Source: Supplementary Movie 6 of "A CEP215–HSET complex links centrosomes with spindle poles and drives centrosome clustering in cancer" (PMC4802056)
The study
The authors ask how centrosomes and mitotic spindle poles are kept together in vertebrate cells, and what part is played by the centrosomal protein CEP215 and by HSET, a motor protein that moves towards microtubule minus ends. They disrupt the genes in the chicken B cell line DT40 and follow mitosis live.

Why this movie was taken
It is one of several examples of live mitosis in HSET knockout (HSET KO) DT40 cells, which make no HSET protein; wild-type cells were filmed for comparison. The cells express GFP-EB3, which marks growing microtubule ends and so shows the spindle and sites of microtubule growth; here it is shown in greyscale. DNA is not labelled. Cells were settled on concanavalin A-coated glass at 40 °C and imaged by spinning-disc confocal microscopy with 1.5 µm z-steps. Single panel; one frame every 5 min for about 3 h, with the clock in red at top right (h:min:s). No scale bar.

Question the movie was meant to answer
How does the mitotic spindle form and behave over time in a cell without HSET?

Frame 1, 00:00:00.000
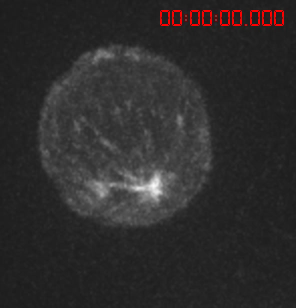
This chicken B cell, which makes no HSET, appears to be entering mitosis: its two centrosomes have already matured into separate microtubule-producing asters. GFP-EB3 binds only the growing plus ends, so it accumulates where many microtubules are being nucleated, and here it marks two star-like foci joined by a bright bundle. The bundle is probably made of microtubules from the two asters overlapping, where in other vertebrate cells kinesin-5 (Eg5) slides them apart to separate the centrosomes. Both asters lie to one side of a large, EB3-poor area that is probably the nucleus, with a few streaks of growing microtubules reaching around or across it. That suggests prophase or very early prometaphase, although with DNA unlabelled I cannot tell whether the nuclear envelope is intact. One aster is brighter, perhaps because it nucleates more or lies nearer the focal plane.

Normally, centrosomes, chromatin and existing microtubules all supply spindle microtubules. Dynein and HSET, both minus-end-directed, gather and crosslink minus ends into poles, while CEP215 helps link centrosomes to them. The cell therefore lacks one crosslinker. The test is whether it can still build a bipolar spindle, focus its poles, keep its centrosomes attached and divide on time.

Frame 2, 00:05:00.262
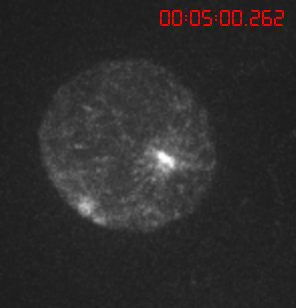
The two centrosomes appear to have moved further apart, from just under a third to about half of the cell's width, and the microtubule bundle between them is no longer visible. That fits continued prophase or early prometaphase separation, probably driven by Eg5 sliding overlapping microtubules and by dynein pulling on asters from the nuclear envelope or cortex. HSET is therefore not needed for the asters to part. In some cancer cells HSET opposes Eg5, but in RPE-1 cells no such opposition was found (PMC9393730), so I cannot assume that an inward brake is missing here.

The brighter aster has become a compact, intense, slightly elongated focus with EB3 comets radiating around it, which suggests stronger nucleation as pericentriolar material accumulates. The second is probably the dim patch against the cortex, with a smaller spot beside it. It may nucleate less or lie partly out of focus, and cell rotation could exaggerate the apparent movement. Between them there are only scattered streaks, so no bipolar spindle has formed yet.

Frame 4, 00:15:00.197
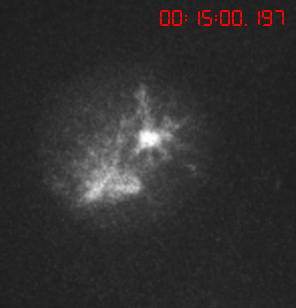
The cell has probably broken down its nuclear envelope and started spindle assembly in prometaphase. At 10 min, thick microtubule bundles from the bright aster still skirted an EB3-poor, nucleus-like region, and the weaker aster had brightened until its focus nearly matched the other, so both centrosomes were by then active nucleation sites. By 15 min that region has lost its outline and a broad mass of growing microtubules occupies the second aster's side of the cell. Tubulin, Ran-GTP and nuclear assembly factors mixing around the chromosomes would favour such growth. The dimmer cytoplasm fits EB3 being recruited onto microtubules, though focus may contribute.

The mass is lopsided: two dense bundles splay apart rather than forming a symmetrical spindle, and I can no longer pick out the second centrosome. The bright centrosome, with short arms in several directions, is joined to the mass only by faint microtubules. Weak minus-end crosslinking without HSET could explain this, but a normal early prometaphase spindle, tilted in view, could look similar.

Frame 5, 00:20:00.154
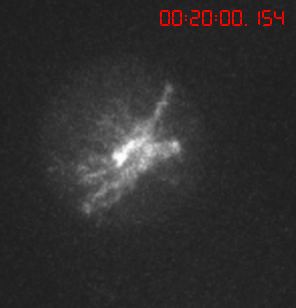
The cell has gathered its separate microtubule arrays into one elongated structure, but not into a spindle with two focused poles. The mass and the bright centrosome, barely connected at 15 min, now lie side by side along a shared axis. Microtubule capture by chromosomes, Eg5 crosslinking and dynein transport would probably draw them together, so HSET is not essential for this step.

The array has several ends: a splayed, frayed tail, a blunt arm tipped by a small EB3-rich spot, and a thin bundle reaching towards the cortex. The brightest focus has stretched into a streak on the array's flank. Its brightness suggests it is the same centrosome, moved inward by about a fifth of the cell's width, but the spot on the blunt arm lies nearer to where that centrosome was at 15 min. The two candidates could therefore be swapped, and either could be the second centrosome or a bundle end. The flank position would fit poor gathering of minus ends and loose centrosome attachment without HSET, but a tilted prometaphase spindle seen in projection could look similar.

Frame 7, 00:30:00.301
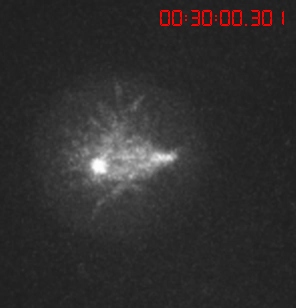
The cell has built a recognisable bipolar spindle without HSET. By 25 min the splayed tail and side bundle had given way to a fuller spindle body with two ends, and this layout persists at 30 min. Dynein with NuMA probably does much of the gathering of minus ends here, while Eg5 keeps the poles apart. The flank position of the bright centrosome at 20 min was therefore transient or a projection effect.

The two poles have different shapes. One compact, intense focus sits at one corner of a broad spindle end. The opposite end is drawn out into a narrow neck, about a quarter to a third as wide as the spindle body, tipped by an EB3-rich spot nearly as strong as the first. That spot continues the one on the blunt arm at 20 min, so it is probably the second centrosome, held a little away from the spindle body. This keeps loose centrosome attachment plausible. In a wild-type cell filmed the same way, the spindle spans about 0.65–0.8 of the cell width between two EB3-rich poles. Here the foci are only about 0.4–0.5 of the width apart, a fifth closer than at 25 min, through compaction or tilt; HSET loss also shortens spindles slightly in RPE-1 cells (PMC9393730). Microtubules also fan from the spindle's side towards the cortex. Without labelled DNA, prometaphase and metaphase cannot be distinguished.

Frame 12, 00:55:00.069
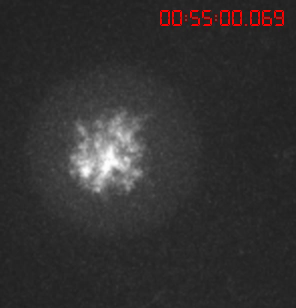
The cell has not entered anaphase in the 25 minutes since it showed a bipolar spindle, and its two-pole layout is no longer visible. The tapered pole, with its bright tip, was still distinct at 35 min. By 40 min the neck had drawn in and the array carried three EB3-rich spots at its edge, two at the formerly broad end and one where the tip had been. From 45 min it is a compact, rounded mass with its brightest focus, probably a centrosome, near the middle. At 45 min alone, a small faint spot lay apart from the array, too brief to call a detached centrosome.

A spindle that swung end-on would look rounded, but should then be only about as wide as it was before. This array is about a third wider, with a similar share of the cell's EB3 signal, so microtubules have probably spread out or lost pole focus, perhaps with some tilt as well. The ragged edge, short protruding bundles and second bright spot at 55 min also suggest poorly gathered minus ends, as expected if HSET normally crosslinks them.

A wild-type cell filmed the same way passed from a bipolar spindle to an elongating, anaphase-like cell in about 15 minutes. The wait here fits a checkpoint delay from incomplete kinetochore attachment, though neither DNA nor kinetochores are labelled.

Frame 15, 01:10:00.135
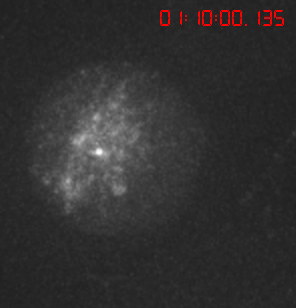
The cell has probably begun to leave mitosis, some 40–45 minutes after it first showed a bipolar spindle. The array stayed dense until 01:05, changing from a ragged mass to a triangle with two bright spots along its broad base, which suggests a wide or divided pole and keeps the focusing defect plausible. Then, within five minutes, the compact array gave way to a fainter, looser band of growing microtubules crossing much of the cell, with EB3 speckles out towards the cortex. In other cells, Cdk1 inactivation at anaphase lets microtubules grow longer and loosens the dense spindle. That fits better than gradual bleaching, because the EB3 signal spread out at once while the cell's total fell by less than a tenth. A wild-type cell filmed the same way shows the same loosening as it enters anaphase.

One compact, EB3-rich spot stands out within the band, probably a centrosome still nucleating microtubules. A fainter round spot lies at the band's edge, close to the brighter base spot of 01:05, and could be the second centrosome or a fragment of pole material. The cell is still round, without a furrow or two separating half-spindles, so anaphase seen obliquely, slippage without division, or spindle breakdown all remain possible.

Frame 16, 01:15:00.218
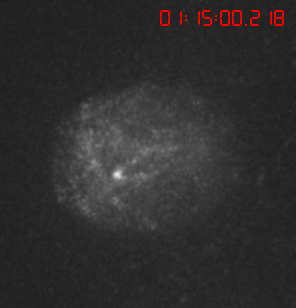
The cell is probably in anaphase, elongating before cytokinesis. Its outline, nearly circular five minutes earlier, is now about a fifth longer along one axis, and the dense spindle has given way to sparse, spread-out EB3 speckles reaching the cortex. A wild-type cell filmed the same way passes through a very similar stage, with an oval cell full of diffuse EB3 speckles, and so does another HSET-deficient cell just before it furrows. Falling Cdk1 activity would favour this by reducing spindle nucleation and letting microtubules grow longer, while spindle elongation and cortical forces probably stretch the cell.

One compact focus, probably a centrosome, stays brightest in one half of the cell. Two faint rows of EB3 speckles diverge from near it along the long axis, probably microtubules of the spindle or its developing midzone. The dimmer regions beside them could be where the chromosome masses lie, but without a DNA label they could simply hold few microtubules in focus.

In the wild-type cell an EB3-rich pole marks each end at this stage. Here I see no second pole; the far half is fainter, so its centrosome may be out of focus, or weak or displaced without HSET. I see no furrow yet, so segregation remains unproven.

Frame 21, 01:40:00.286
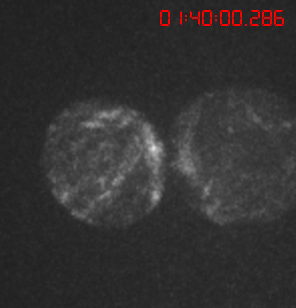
The cell has divided, so slippage without division is ruled out. By 01:20 a deep furrow had squeezed a continuous band of growing microtubules into a waist, presumably through RhoA-driven actomyosin contraction guided by the central spindle. By 01:25 this band had become two EB3-rich tips facing each other across a dark gap, the likely midbody. The gap may be bridged by stable microtubules that EB3 does not mark, so abscission is unproven.

At 01:25 one daughter carried a bright focus at its far end, probably its centrosome, sending microtubules towards the bridge. By 01:40 both daughters have rounded, and their microtubules form curved bundles around EB3-poor, probably nuclear regions, with strong signal near the sister. Centrosome movement towards the bridge is possible, but a wild-type cell also builds paired EB3-rich patches on either side of its bridge, so this arrangement need not reflect HSET loss.

Without HSET, then, the cell completes furrowing, and does so quickly once its spindle loosens: about ten minutes to a deep furrow, against about five in the wild-type cell. The long wait came earlier, before anaphase. Accurate chromosome segregation remains untested.

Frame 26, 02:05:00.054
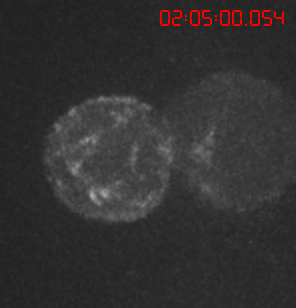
The two daughters have settled into what look like interphase microtubule arrays, probably in early G1, and neither rebuilds a spindle. At 01:45 the brighter daughter still held a strong EB3 focus right against its sister, with curved bundles running back through the cell. Its centrosome may have moved to the bridge, as centrioles do in some mammalian cells, although only occasionally and depending on cell line (PMC2893098). The focus could instead be microtubules growing beside the midbody, as in the wild-type cell. By 01:50 it had weakened to an elongated patch, while a compact spot appeared deep in the cell, away from the contact; this could be the centrosome returning to the cell's interior. Neither is distinct by 01:55. By 02:05 short EB3 streaks lie around a broad EB3-poor region, probably the re-formed nucleus, with no single dominant focus, as expected when pericentriolar material is shed after mitosis.

The daughters have closed the gap between them and remain pressed together while shifting relative to each other, so abscission is still unresolved. The sister is fainter, probably partly out of focus, but shows an EB3 patch facing the contact. Without HSET, both cells can rebuild interphase arrays; their chromosome content remains unknown.

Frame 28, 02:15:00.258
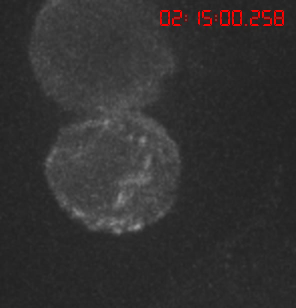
The daughters remain in an interphase-like state, and the main change is mechanical: the sister has swung about a quarter-turn around the brighter daughter without losing contact. Such swinging without separation fits a remaining midbody tether, but adhesion between the cells would also explain it, so abscission is still unproven. The movement could come from actomyosin activity or from drift of a loosely attached pair.

In the brighter daughter, short EB3 streaks still border a broad EB3-poor region, probably the nucleus, and speckles line the cortex most strongly opposite the sister. Comets turn over within seconds, so these are newly growing ends in a maintained array, not the same microtubules. Streaks stay mostly away from the contact as the sister swings, suggesting the pair may be turning together. No dominant centrosomal focus or spindle appears. The sister's EB3 patch near the contact is no longer distinct, but its hazy signal suggests defocus, so that loss says little about its centrosome.

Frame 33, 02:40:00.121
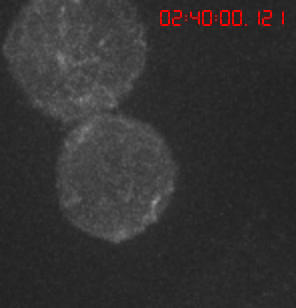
The daughters stay in interphase, but they briefly pull apart, exposing a possible physical link between them. A narrow gap had opened by 02:20, and at 02:25 a thin EB3-positive spike from the brighter daughter spanned much of a wider one, with microtubule bundles converging at its base. At 02:30 the bodies were still apart, but only a pointed cone remained there; by 02:35 the gap was closing and by 02:40 the cells were pressed together again. Parting and returning along nearly the same line favours a midbody tether, so abscission may be incomplete. However, at 02:30 the same daughter had become angular and drew out a bright point on the side away from its sister, so the cone could be one of several cortical protrusions, and an adhesive membrane strand could also explain the link.

At 02:25 bundles curved around a round EB3-poor area in the brighter daughter, strengthening its identification as a nucleus. By 02:40 it shows mainly fine speckles and a few cortical streaks, perhaps because the focal plane has shifted. The sister now shows speckles throughout and a small bright spot, possibly its centrosome, so its earlier haze was indeed defocus. Both daughters therefore maintain dynamic microtubules without HSET.

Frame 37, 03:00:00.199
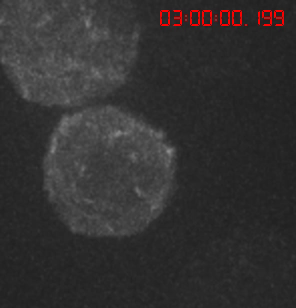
Both daughters stay in interphase, and neither starts another spindle. In the brighter one, EB3 streaks and a curved bundle at 02:50 border a round, EB3-poor region, and short streaks again ring it at 03:00. This further supports a re-formed nucleus with microtubules growing around it. An EB3-rich patch near the sister at 02:45 fades within ten minutes, so it could be a centrosome passing through focus or just a cluster of growing ends. The sister also keeps scattered speckles and short streaks.

The daughters remain close together but show only a thin dark gap at 03:00, with no visible bridge, so abscission is still unresolved.

Overall, this HSET-deficient cell separated its centrosomes, built a bipolar though irregular spindle and divided in two. Roughly 55 minutes passed between probable envelope breakdown and the array's loosening, against at most about 20 in a wild-type cell filmed the same way. Two other HSET-deficient cells, one of them tripolar, also took about an hour, so a delay before anaphase looks real, although these are few examples. Segregation accuracy remains untested.

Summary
A mitotic cell turns two centrosomal asters into a bipolar spindle by combining centrosomal nucleation, growth around chromosomes and motors that slide and gather microtubules. Here GFP-EB3 shows where microtubules grow in a cell without HSET. Two unequal asters, joined by a bundle at 0 min, moved apart by 5 min and were nearly equal in EB3 signal at 10 min. After probable envelope breakdown between 10 and 15 min, microtubules formed a lopsided, multi-ended array (20 min), then a short bipolar spindle (25–35 min) with one broad end and one drawn-out neck tipped by an EB3-rich spot, probably a centrosome. From 40 to 65 min the array was rounded or triangular, ragged and wider than the earlier spindle, so tilt alone does not explain it; its pole focus had probably loosened. It loosened abruptly by 01:10, probably at anaphase onset, the cell was elongating at 01:15, and a furrow was deep by 01:20. By 01:25 two EB3-rich tips faced each other across a probable midbody. The daughters rebuilt interphase-like arrays by about 02:05 and kept them to 03:00, moving around each other and briefly parting.

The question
Without HSET, this cell still separated its centrosomes (0–5 min), formed a bipolar spindle (25–35 min) and divided (01:20–01:25), so HSET is not essential for these steps here. The spindle was irregular: splayed at 20 min, with one pole drawn out at 25–35 min, and ragged or broad-based at 40–65 min. A wild-type cell filmed the same way kept a spindle with two EB3-rich poles, spanning about 0.65–0.8 of the cell width rather than 0.4–0.5. This fits weaker gathering of minus ends and possibly loose centrosome attachment, with tilt a remaining contributor. About 50–60 minutes from probable envelope breakdown to loosening is slow beside that wild-type cell, at most about 20 minutes, and similar to two other HSET-deficient cells. One cell without DNA or centrosome markers cannot establish centrosome detachment, segregation accuracy or how common these defects are.

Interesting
First, the two asters began unequal but nearly matched by 10 min, and at 25–35 min both spindle ends carried strong EB3 foci. The lasting difference is shape: one pole is broad, the other a narrow neck. The second centrosome may be only loosely held to the spindle body. Confidence is moderate, because tilt could exaggerate the neck. Label centrin and γ-tubulin, and compare centrosome-to-spindle distance with wild type in full z-stacks.

Second, the bipolar layout disappeared from about 40 min, yet the cell divided. The array became about a third wider than the earlier spindle, which argues against a simple swing end-on; its poles may have lost focus and recovered. Confidence is moderate. Three-dimensional imaging of centrosomes and DNA, plus HSET re-expression, would test this.

Third, a strong EB3 focus lay against the sister at 01:45, and the daughters parted and rejoined at 02:20–02:40, with a thin EB3-positive spike at 02:25. The centrosome may visit the bridge, and the bridge may persist, but a wild-type cell also shows EB3-rich patches beside its bridge, so HSET loss need not be involved. Confidence is low. Label centrin, CEP55 and membrane, and cut the bridge by laser: a tethered pair should then drift apart.

